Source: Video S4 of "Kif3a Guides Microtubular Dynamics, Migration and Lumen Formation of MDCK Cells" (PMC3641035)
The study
The authors use tetracycline-inducible shRNA to deplete Kif3a, a subunit of the microtubule motor kinesin-2, in MDCK cells (a dog kidney epithelial line), and test what Kif3a does outside cilia, in cell migration, microtubule behaviour and the formation of multicellular structures.

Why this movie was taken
It was used to measure microtubule dynamics in migrating cells. Kif3a-i cells stably expressing fluorescent α-tubulin (YFP in the text, Venus on the label), which marks microtubules (white), were grown for two days with or without tetracycline. The layer was scratched, and cells at the leading edge were filmed live by TIRF microscopy (which shows the part of the cell close to the glass) six hours after wounding. Left: no tetracycline (-Tet, Kif3a present). Right: tetracycline (+Tet, Kif3a depleted; tetracycline also turns on a GFP reporter). There are 24 frames; the printed clock runs from 0 to 1 min 55 s, about 5 s per frame. Scale bars 5 µm.

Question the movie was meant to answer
How do microtubules and their ends behave over time in migrating cells with and without Kif3a, and does anything differ between the two?

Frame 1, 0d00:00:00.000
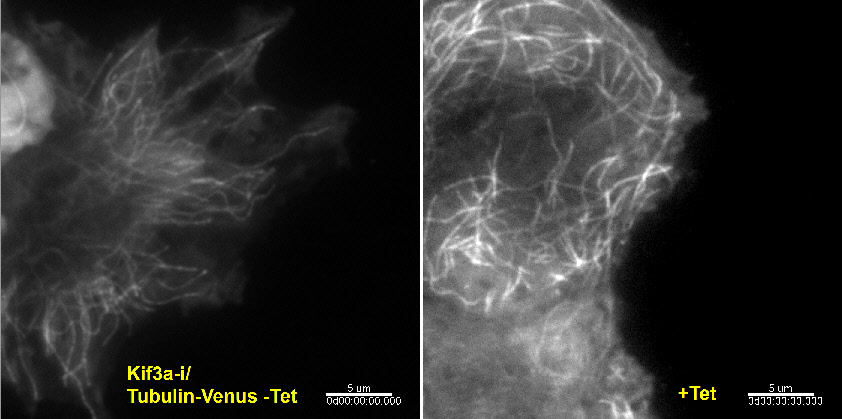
Migrating MDCK cells at a scratch edge push out protrusions while microtubules, hollow polymers of α/β-tubulin, extend toward the front. Known from other work, their plus ends alternate between growth, pause and abrupt shrinkage (dynamic instability), and proteins at the tips and cortex can capture or stabilise them. Kinesin-2, which contains Kif3a, walks toward plus ends carrying cargo, so its loss could alter how ends grow, pause or shrink near the edge; the movie tests this.

At time zero the Kif3a-containing cell has several pointed protrusions, and its tubulin-labelled microtubules fan into them, mostly lengthwise, with a few single filaments running far out and many ends short of the membrane. In the depleted cell, the front is blunter, and many microtubules bend along the margin, arching around a central area with few filaments near the glass, probably beneath the nucleus or where the cell base lifts. Others cross in a tangle or appear as short pieces, which may be longer microtubules dipping out of the TIRF layer. The GFP reporter probably adds to this cell's diffuse haze, so brightness cannot be compared as tubulin level. One cell per condition, in one frame, shows arrangement only; whether the ends behave differently remains open.

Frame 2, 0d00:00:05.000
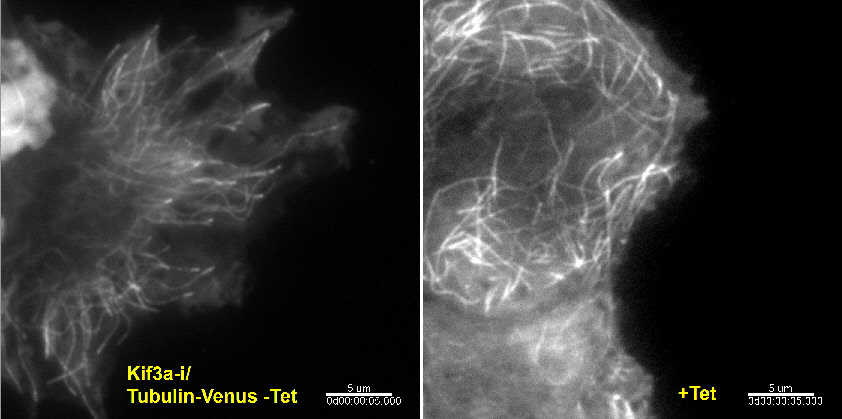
Within five seconds, microtubules in the Kif3a-containing cell have already rearranged near the front, as expected if their outer ends are adding and losing tubulin. One end in the lower protrusion and one heading for the tip of the large protrusion each lie about 0.7 µm farther out, and a filament in the central bundle now shows more than 1 µm beyond where it faded before, consistent with rapid plus-end growth. Other ends, such as the lowest in that bundle, stay in place, so neighbouring microtubules are not moving in step. The whole base of this cell also brightens by about a third, haze as well as filaments, and the depleted cell by about a tenth. The imaged layer near the glass is therefore probably still settling, so brighter segments do not mean new polymer and some of the apparent extension could come from focus.

In the depleted cell, most curved marginal filaments and the isolated central ones keep their course, with only small changes in segments near the edge. A single interval cannot separate pausing from slow dynamics, so a difference between conditions is not yet established.

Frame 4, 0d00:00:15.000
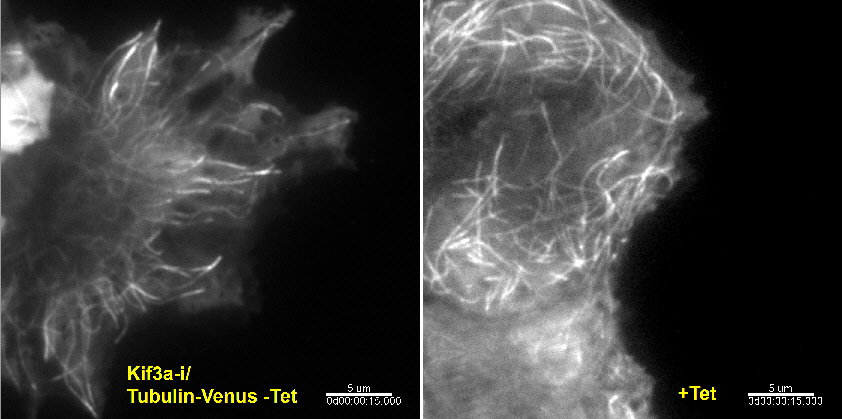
Microtubules in the Kif3a-containing cell are now clearly growing, each on its own schedule. In the central bundle, one end advances over both five-second steps, gaining nearly 2 µm in all (about 11 µm/min), and a neighbour gains more than 1 µm. Such progressive extension fits tubulin adding at plus ends better than a focus change alone. The filament in the large protrusion gains about 1 µm, arrives near the tip and then stops. The bundle's outermost end hardly moves, so it has probably paused near the cell edge. Another end is lost from its outer position, by shrinkage or by leaving the TIRF layer. An upper filament and one in the lower protrusion curve as they lengthen, probably deflected by the cortex or an obstacle.

The depleted cell is dynamic too: a central filament becomes visible farther inward, and a faint arc over the lower network disappears, though either could reflect movement to or from the glass. Most of its marginal microtubules keep their paths. Growth is easier to follow with Kif3a present, but the tangled array hides many ends in the depleted cell, so this is not yet a measured difference.

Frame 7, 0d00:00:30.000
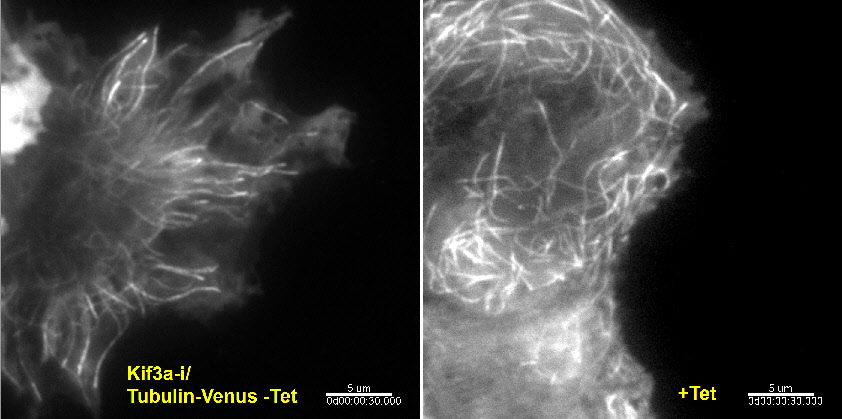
Growth, pausing and loss of microtubule ends now all occur in the Kif3a-containing cell. The outermost central end, apparently paused before, moves about 1.5 µm farther out, so that pause was temporary. In the lower protrusion, one end advances a little over 1 µm while its neighbour's tip bends sharply and then no longer shows the hook, as if a growing filament buckled against resistance and then shortened or sprang straight. The filament at the tip of the large protrusion recedes by nearly 3 µm over the first 10 s, in two similar steps from its tip, leaving a bright short segment. Stepwise loss from the end fits catastrophe (a switch to shrinkage) at about 17 µm/min, although lifting out of the TIRF layer could contribute.

In the depleted cell, a marginal microtubule end advances about 0.7 µm into the small point at the leading edge within five seconds, then holds for 10 s. The long, isolated central filament keeps its course, but its inner end drops out of view by 1 µm or more at 0:20 and is back by 0:30, by shrinkage and regrowth or by dipping from the glass. The lower tangle rearranges: a long oblique filament loses its lower course and shorter segments brighten. Kif3a depletion therefore has not frozen the array, though some ends near the edge may dwell longer.

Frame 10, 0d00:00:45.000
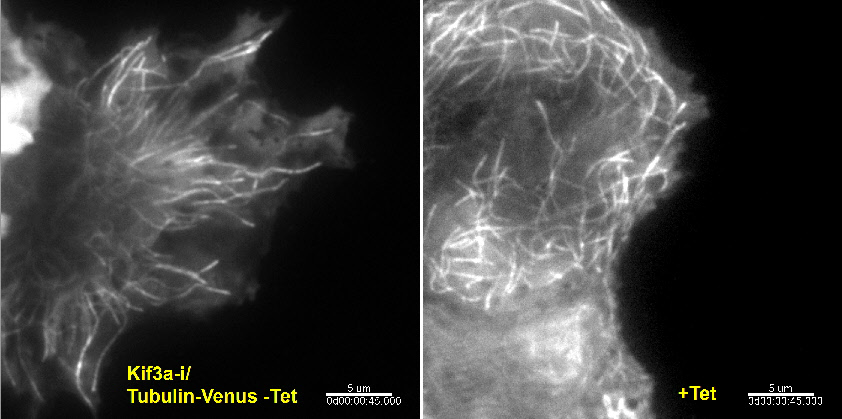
Microtubules in the Kif3a-containing cell go on growing into the protrusions. The outermost central end moves forward at every step, gaining almost 2 µm in 15 s (about 7 µm/min), a steady advance that fits tubulin adding at its plus end. A lower neighbour grows faster, about 2.5 µm toward the front. In the large protrusion that had nearly emptied, the remaining segment extends about 1 µm back toward the tip. That may be rescue (a switch from shrinkage to growth), but a microtubule settling back into the TIRF layer would look similar.

In the depleted cell, the end at the small point of the leading edge does not stay put: it drops back by roughly 0.7 µm at 0:35 and reaches the same spot again at 0:40, so its stay there had lasted about 10 s. A second end appears just beside it, withdraws and returns. The site is thus revisited rather than permanently occupied, unless these ends briefly lift from the glass. The nearby hooked filament keeps its curl, consistent with a long pause or attachment at the cortex. Away from the margin, one central filament lengthens slightly and then loses a little over 1 µm in five seconds, probably by shrinking. Kif3a depletion thus leaves dynamic ends, and many others remain hidden in the tangle.

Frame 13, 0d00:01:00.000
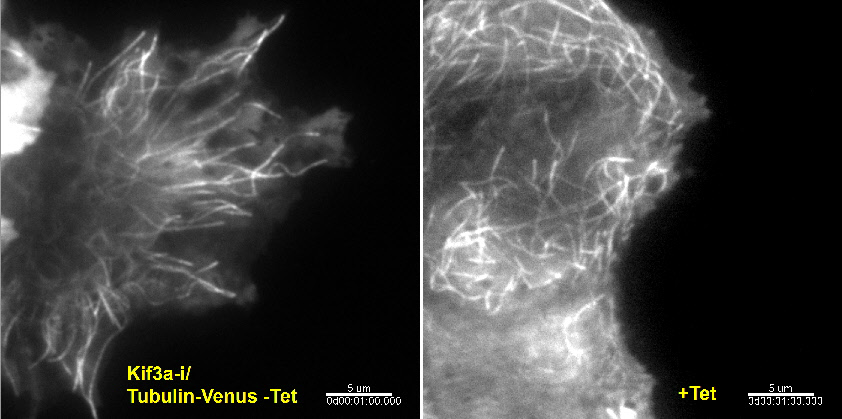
Microtubules in the Kif3a-containing cell are now re-supplying the large protrusion with a fresh, fast-growing filament. It leaves a point in the central bundle where several filaments cross and heads into the protrusion, gaining about 2.2 µm from 0:50 to 1:00 (roughly 13 µm/min), about twice the pace of the outermost central end earlier. In the upper protrusion another end advances steadily toward the tip, about 1.5 µm in 15 s. The outermost central end gains only about half a micrometre while its shaft turns wavy, as if it were pushing against the cell front or being compressed by rearward actin flow. The rescued filament in the large protrusion loses nearly 2 µm by 0:55, then regains about half of that.

In the depleted cell, ends away from the margin are plainly dynamic. One filament at the border of the central area loses about 1.5 µm in 5 s, then regrows roughly 1 µm, fitting catastrophe and rescue. Nearby, another lengthens inward while the long isolated filament shortens by about 1 µm, then largely holds. At the margin, the curl persists, and the end at the small point now sits about half a micrometre behind its earlier post. Kif3a loss thus spares growth, shrinkage and probably rescue; any difference would lie in their timing.

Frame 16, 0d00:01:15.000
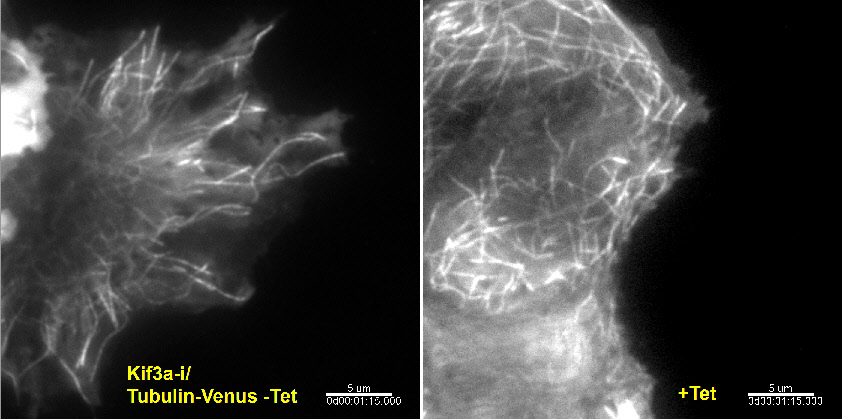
Microtubules in the Kif3a-containing cell keep exploring the protrusions, with growth, loss and regrowth following within seconds. The new filament from the central crossing point runs on into the large protrusion, adding about 2.5 µm by 1:10 at a similar fast pace, and then lies beside the older filament there along one bent path, perhaps guided by it. The outermost central end gains about 1.5 µm, mostly in the last 5 s, and almost reaches the cell front while its shaft bows, consistent with pushing against resistance or compression by actin flow. In the upper protrusion, the end that had been advancing holds, loses about 2 µm in one 5 s step, then regains some, fitting catastrophe and rescue near the tip. An end in the lower protrusion also falls back before growing to the edge, where it curves.

In the depleted cell, a hooked filament a few micrometres inside the edge loses its curl within 5 s, leaving a short segment, whereas the curled filament right at the margin persists, its free end now joining the filaments along the edge. Several short, roughly parallel ends sit at the small point, suggesting that other microtubules reach this site. Marginal ends therefore turn over without Kif3a while some marginal shafts stay, weakening a simple stalled-end picture; longer dwelling remains unproven.

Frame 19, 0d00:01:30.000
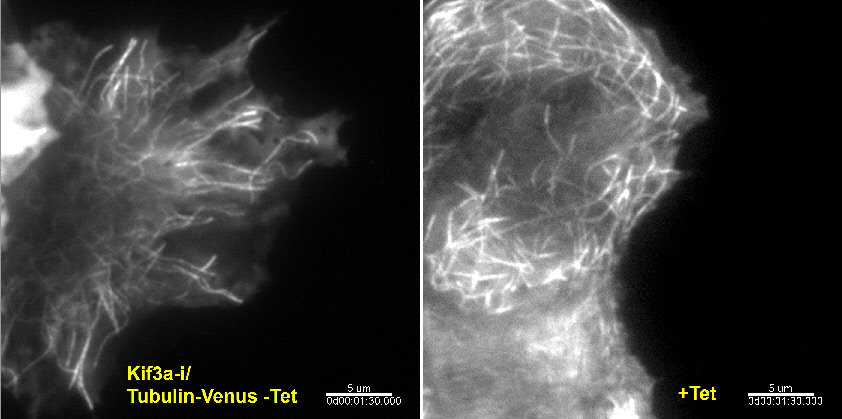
Microtubules that reach the front of the Kif3a-containing cell stay there only briefly. The outermost central end holds at the edge for about 10 s, then loses nearly 3 µm within the last 5 s, leaving a wavy shaft. That speed fits catastrophe better than compression or slow sliding, though lifting from the glass could contribute. In the same 5 s, the end that had regrown almost to the tip of the upper protrusion falls back about 1.5 µm. Both filaments sharing the bent path in the large protrusion also draw back, and one then hooks. The lower protrusion's end loses its curved tip, then holds. Elsewhere growth continues: toward the upper-left margin, one end advances at every step, gaining nearly 2 µm and bending. Catastrophe is therefore local rather than cell-wide.

In the depleted cell, a filament end crossing the central area reaches about 1.5 µm farther inward, then nearly holds, and the long isolated filament regains about 1 µm at its inner end; either growth or settling into the TIRF layer is possible. At the small leading point, the parallel short ends give way to fewer filaments, one close to the tip, and just beside the marginal curl a microtubule extends outward into a thin spike of the edge. Marginal microtubules still turn over without Kif3a, and a few do point outward.

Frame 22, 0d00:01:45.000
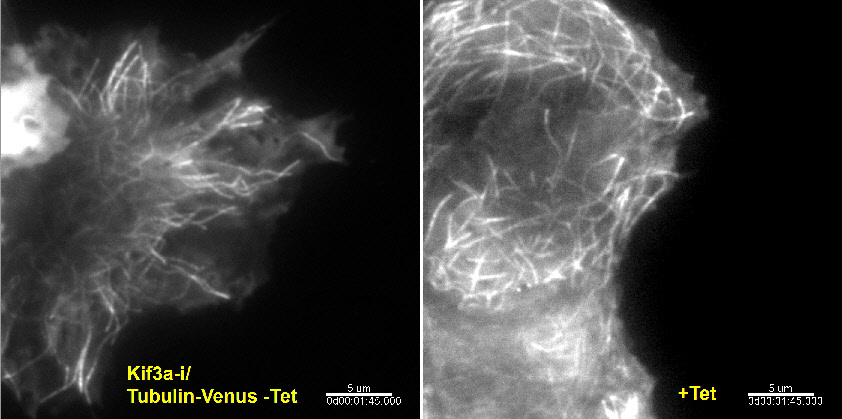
Microtubules in the Kif3a-containing cell switch state independently, so shrinkage in one leaves growth beside it untouched. The outermost central filament loses its wavy outer part, about 2 µm, in the first 5 s; an end in the same bundle then extends about 1.5 µm over 10 s, which fits rescue if it is the same microtubule. In the large protrusion, the hooked filament straightens and grows at every step to near the tip, gaining about 2.5 µm (roughly 10 µm/min), while the fast-grown filament beside it is lost within one 5 s step. The end at the upper-left margin has reversed and lost its bent tip, and an upturned branch in the lower protrusion vanishes in the last 5 s, probably by catastrophe. The upper protrusion is losing its microtubules and drawing in: its outer part empties of filaments by 1:35 and it narrows steadily.

In the depleted cell, one filament crossing the central area loses most of its length within 5 s while the long isolated one beside it holds, so shrinkage is local here too, unless it lifted from the glass. At the small leading point, an end reaches slightly farther out and its shaft curves into a hook, probably deflected by the cortex. Similar hooks occur with Kif3a, so bending alone does not distinguish the conditions.

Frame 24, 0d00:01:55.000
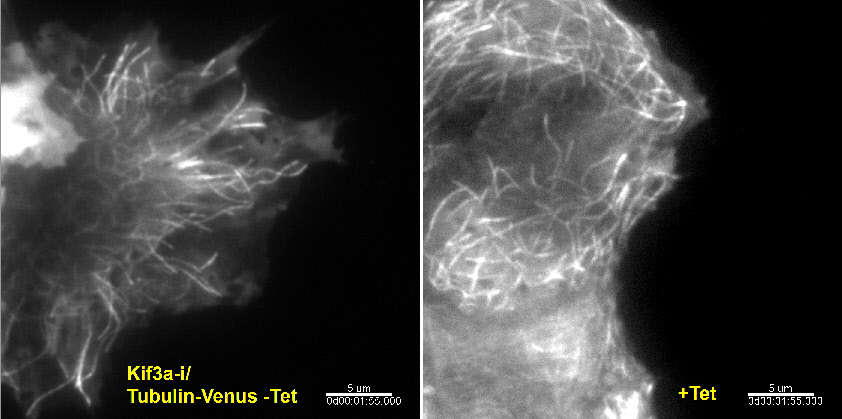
Microtubules in the Kif3a-containing cell continue to probe several protrusions at once without staying at any one tip. The filament that had just reached the tip of the large protrusion loses about 1.5 µm from its end in 5 s while its remaining outer stretch stays bright, then disappears over the next 5 s; loss that starts at the tip fits catastrophe better than lifting from the glass, though both may contribute. Beside it, a filament grows about 1.5 µm and curls along the protrusion's flank, probably guided by the cortex. Microtubules become visible at the base of the narrow upper protrusion, mostly in the last 5 s, but not toward its tip, and the upturned branch lost earlier from the lower protrusion returns, fitting rescue or resettling near the glass. Behind this cell, a bright neighbour pushes a lobe about 1 µm farther toward it, so the cell is also being met from the rear.

In the depleted cell, the end at the small leading point loses its outermost tip, leaving the hooked shaft, while the long isolated filament nearly holds. The movie therefore ends with dynamic ends in both cells. Slower turnover without Kif3a remains possible, but showing it would require tracking many ends in many cells.

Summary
MDCK cells at a wound edge send microtubules outward, where growing ends explore protrusions and can, as known from other work, support adhesion and transport. In the Kif3a-containing cell, microtubules fanned lengthwise into several protrusions throughout. Their ends grew at about 7–11 µm/min in most steady runs (0:05–0:15, 0:30–0:45, 1:30–1:45) and at roughly 14 µm/min in one filament entering the large protrusion (0:50–1:05). They paused near the front for seconds and were often lost abruptly: the outermost central filament approached the edge at 1:15, then lost nearly 3 µm just before 1:30. Neighbours changed state independently, as dynamic instability predicts.

In the depleted cell, many microtubules curved along the blunt margin around a sparse central area. Ends repeatedly visited a small leading point: one stayed about 10 s (0:20–0:30), dropped back at 0:35 and returned by 0:40. A curled marginal filament lasted throughout. Central ends shrank and regrew near 1:00, and the array kept its overall arrangement to 1:55. Kif3a loss therefore did not abolish turnover. Some apparent appearances and losses may be filaments moving through the TIRF layer.

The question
The movie answers partly. The clearest difference is orientation: within a few micrometres of the edge, about two-thirds of the bright filament length runs nearly parallel to the margin in the depleted cell, against about one-third in the Kif3a-containing cell. The study's EB1 movie, in other cells, agrees: growing ends track outward with Kif3a and along the margin without it.

The second difference is persistence. The filament pattern near the edge is replaced faster with Kif3a (correlation about 0.5 after 15 s and 0.2 after a minute) than without it (about 0.7 and 0.5). This fits dampened dynamics, and a later study summarises the earlier work as oblique growth with tips that appear frozen after Kif3a depletion [PMC4605505]. Here the tips are not all frozen: growth, shrinkage and probable rescue persist (1:00), and the one leading-point end that could be followed held no longer than ends in the other cell's lower protrusion (1:15–1:30). Retraction of the Kif3a-containing cell, denser crossings and GFP haze also affect the persistence measure. With one cell per condition, neither a change in end rates nor Kif3a as its cause is established. Tracking many ends in many cells is needed.

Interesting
First, the narrow upper protrusion of the Kif3a-containing cell holds long microtubules at 1:00. Its end collapses at 1:10, regrows, collapses again at 1:30, and long filaments are gone by 1:35. The protrusion draws in over the same period, that part of the front falling from about 40 µm² at 1:00 to 23 µm² at 1:55. Microtubule loss might weaken a protrusion, or retraction might expel them; confidence in the association is moderate, in its cause low. Film membrane and tubulin together, then depolymerise microtubules locally with light.

Second, the depleted cell's outline barely moves, whereas between 0:15 and 1:55 the other cell loses about 33 µm² and gains about 9 µm² in the field: its upper and large protrusions retract while its lower front spreads until about 1:30. Over these two minutes it remodels rather than advances. Marginal microtubules could follow from a quiet edge rather than cause it. The contrast is clear here, its generality uncertain. Measure edge speed and microtubule angle in many cells, including Kif3a rescue and tetracycline-only controls.

Third, a kinked, isolated filament persists in the depleted cell's central area while others turn over, yet its inner end drops back by up to about 1 µm and returns more than once (0:20, 0:50, 1:20). It may be a stable shaft with a dynamic end, or one end dipping from the glass; confidence is low. Stain for acetylated or detyrosinated tubulin, or test nocodazole resistance, in both conditions.

